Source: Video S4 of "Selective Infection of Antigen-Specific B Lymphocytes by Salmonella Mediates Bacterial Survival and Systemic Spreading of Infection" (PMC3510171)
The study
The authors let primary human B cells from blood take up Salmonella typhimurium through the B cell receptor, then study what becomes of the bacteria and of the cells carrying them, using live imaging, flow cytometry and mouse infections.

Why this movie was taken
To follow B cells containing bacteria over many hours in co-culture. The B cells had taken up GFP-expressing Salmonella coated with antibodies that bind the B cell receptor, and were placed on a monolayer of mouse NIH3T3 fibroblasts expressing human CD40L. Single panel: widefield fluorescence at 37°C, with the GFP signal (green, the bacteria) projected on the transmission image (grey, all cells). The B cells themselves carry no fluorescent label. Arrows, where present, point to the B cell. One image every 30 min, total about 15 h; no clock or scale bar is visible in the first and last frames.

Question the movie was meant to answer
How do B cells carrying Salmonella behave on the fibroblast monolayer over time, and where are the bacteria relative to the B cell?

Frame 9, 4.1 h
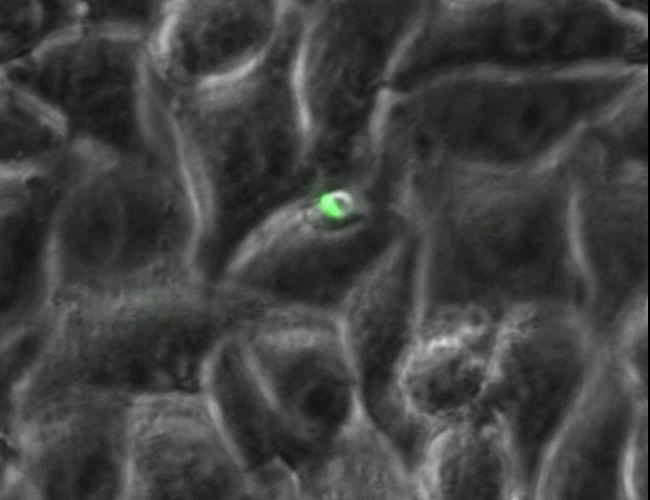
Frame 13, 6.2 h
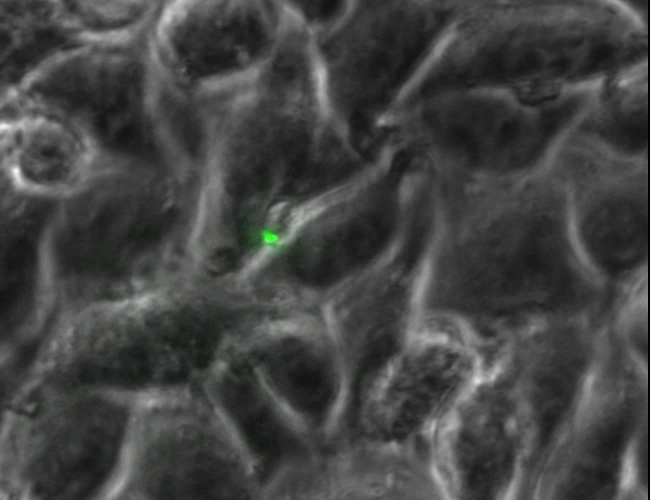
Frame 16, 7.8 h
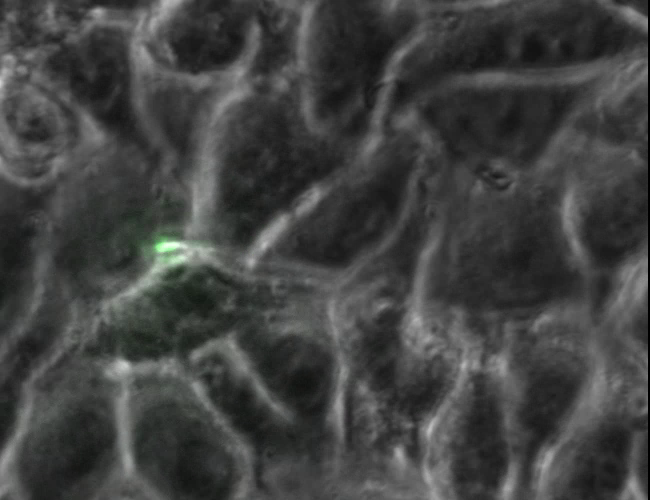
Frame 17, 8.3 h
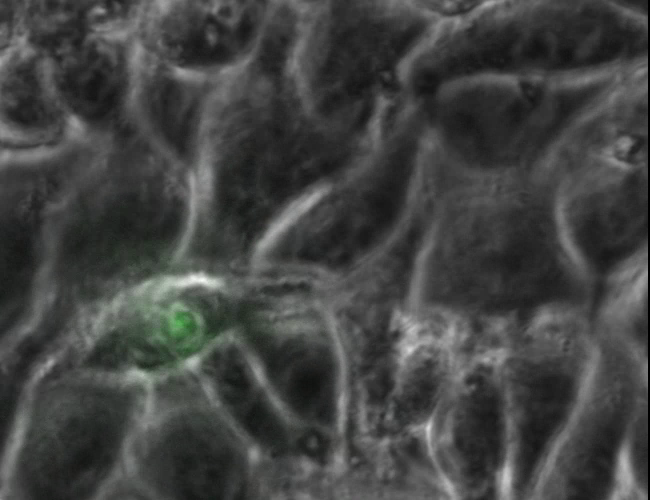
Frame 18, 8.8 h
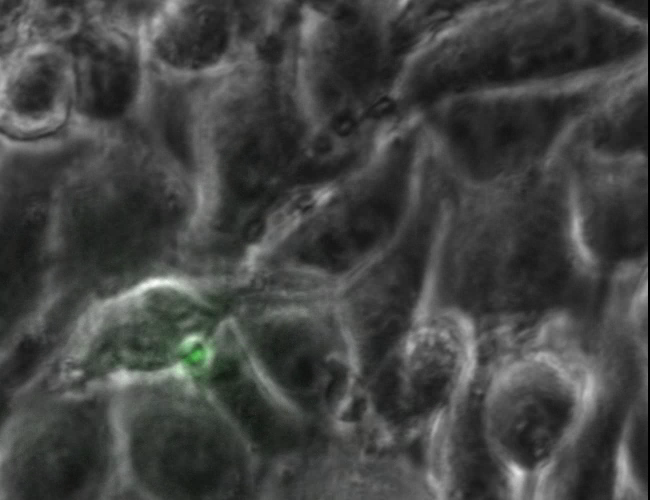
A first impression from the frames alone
A diffuse GFP-channel glow rises for about 11 h with a spatial gradient and starts before the B cell arrives. Seen: a faint haze is present by about 4 h (perhaps 3.6 h), strengthens and spreads to most of the sheet by 15 h, and stays weakest on the far side. It precedes the B cell's arrival at 7.8-8.3 h, so the cell's compact cargo is an unlikely source. Established: widefield collects out-of-focus light, and Salmonella can replicate in fibroblasts. Inference: bacteria multiplying outside the field or above focus, perhaps in a feeder cell infected by another B cell, could light this region. If so, the dish contains growing bacteria beside a B cell whose cargo does not expand. Medium fluorescence, autofluorescence or changing display scaling are alternatives.

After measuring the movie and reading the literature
Green haze looks like drifting background, not growth
The green haze over the feeder cells is really in this one movie, but late on it rises almost equally everywhere over a brightness slope that hardly changes, as drifting background would and as a growing clump of bacteria at one spot would not; what causes the drift is untested.

What cannot be tested comes first: there is no raw GFP channel, blank well or bacteria without GFP, so the origin of this light stays unknown. The shape of its rise can be tested.

The haze is real in this one movie. Away from the cargo the green excess is zero in frames 1-6, measurable from about frames 8-10, and 7 grey levels at 15 h, while transmission brightness is stable. It starts over the dark fibroblast before the B cell's cargo comes near, as the first reader said.

The reader's inference was that bacteria growing nearby light the sheet. A growing source at one place should steepen the brightness slope as it raises the level; simulated through the same black level, doubling it gives a slope ratio of 2.02, and an even rise gives 1.01. In the movie, from frame 24 to 30, the level rises 2.40-fold and the slope ratio is 0.91 (0.77-1.07; 155 blocks). To frames 28 and 29 it is 1.11 and 1.28, slightly above even, but below the 1.66- and 1.95-fold level rises. So late light is added nearly evenly over a slope that was already there.

A dark disc stays at one camera position in 11 of 11 frames and is about as deep when the haze around it is 6 as when it is 14. That suggests a blemish seen against a large hidden background (inference). Much of the field dims together twice: 126 of 146 and 150 of 182 blocks fall.

Background also drifts in 3 of 5 other movies: S5 up, at the same lower-left side; S2 up, without feeders or visible growth; S1 down, while bacteria grow. In S3 and S6 it is hidden at display zero. S6's infected feeder has a compact halo.

Against my reading: the slope test is uninformative from baselines at frames 20 and 22 (13 of 13 pairs), and the frame 8-13 patch follows the fibroblast and differs from the late map. I therefore claim an even rise only for about 12-15 h; a common cause for the earlier haze is inferred. GFP spread through the whole medium would also rise evenly and is not excluded (8%).

Figs 2, 3, 4, 5 and S1 were opened; Fig. 3A shows the greener 15 h background without comment. Shading with a drifting baseline is a known nuisance (PMC5472168). I score this an artefact; nothing biological is left as new.

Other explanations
1. A localised colony growing outside the field or above focus: about 5%. For: haze precedes the cargo; S6 shows one feeder can be infected (1 of 1 event). Fixed shape alone does not exclude it, since a stationary source also keeps its shape. Against: it should steepen the gradient as the level rises (simulated 2.02), but 0.91-1.28 was measured over f24-f28, f29 and f30; two field-wide falls. In S6 the halo is 0.7 at 60 px and 0 at 120, though its black level may hide weaker light. For f8-f23 it is not excluded.
2. Diffuse GFP in the medium from bacteria growing or dying across the well, or a very distant source: about 8%. It would also rise evenly, so the gradient test cannot exclude it. Against, weakly: S2 rises with no visible growth, S1 falls during growth, gentamicin is in the medium.
3. Feeder autofluorescence as main source: about 6%. For: the early patch over the dark fibroblast. Against: late haze shows little cell structure (high-pass r with phase -0.17), though compression blunts that test.
4. Cargo halo: real near the cargo (f20: 26 at 20 px, 8.5 at 80 px) and likely shapes f14-20; cannot make the first distant patch. About 3% as main cause.
GFP-channel rescaling is not separable from a true background rise and is included in the best reading.

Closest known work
Nearest opened: PMC5472168 (BaSiC, by keyword). Same: fixed spatial shading plus a baseline that changes over time in time-lapse movies. Differs: its fluorescence example is bleaching (a fall), whereas here it rises. Left as new: nothing biological, only this instance.
PMC3510171 (source), opened: compact feeder infection in S6; haze not mentioned in the passages read.
PMC3528736, opened by keyword: medium vitamins and GFP bleaching; no rising background shown.
PMC12407279 and PMC9433700, titles and openings only: autofluorescence rise as a phototoxicity readout; Salmonella niches including fibroblasts. Leads only.

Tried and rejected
My first report leaned on the fixed shape of the haze (r up to 0.99; one offset explains 83-95% of variance). That does not separate drift from a stationary growing source, and the late map included the frames compared with it, so it is now secondary. Replaced by the gradient-ratio test with simulated controls. That test fails to inform for baselines f20 and f22. Two early searches for the dark disc used wrong coordinates or the image edge, corrected in a check. One S1 dark spot could not be tracked, so shared dust between movies is not claimed. S5 also falls and rises (5.97, 6.37, 5.39, 2.66, 4.52 in f21-25). If the disc is dust, its constant depth implies a large hidden background; that is inference.

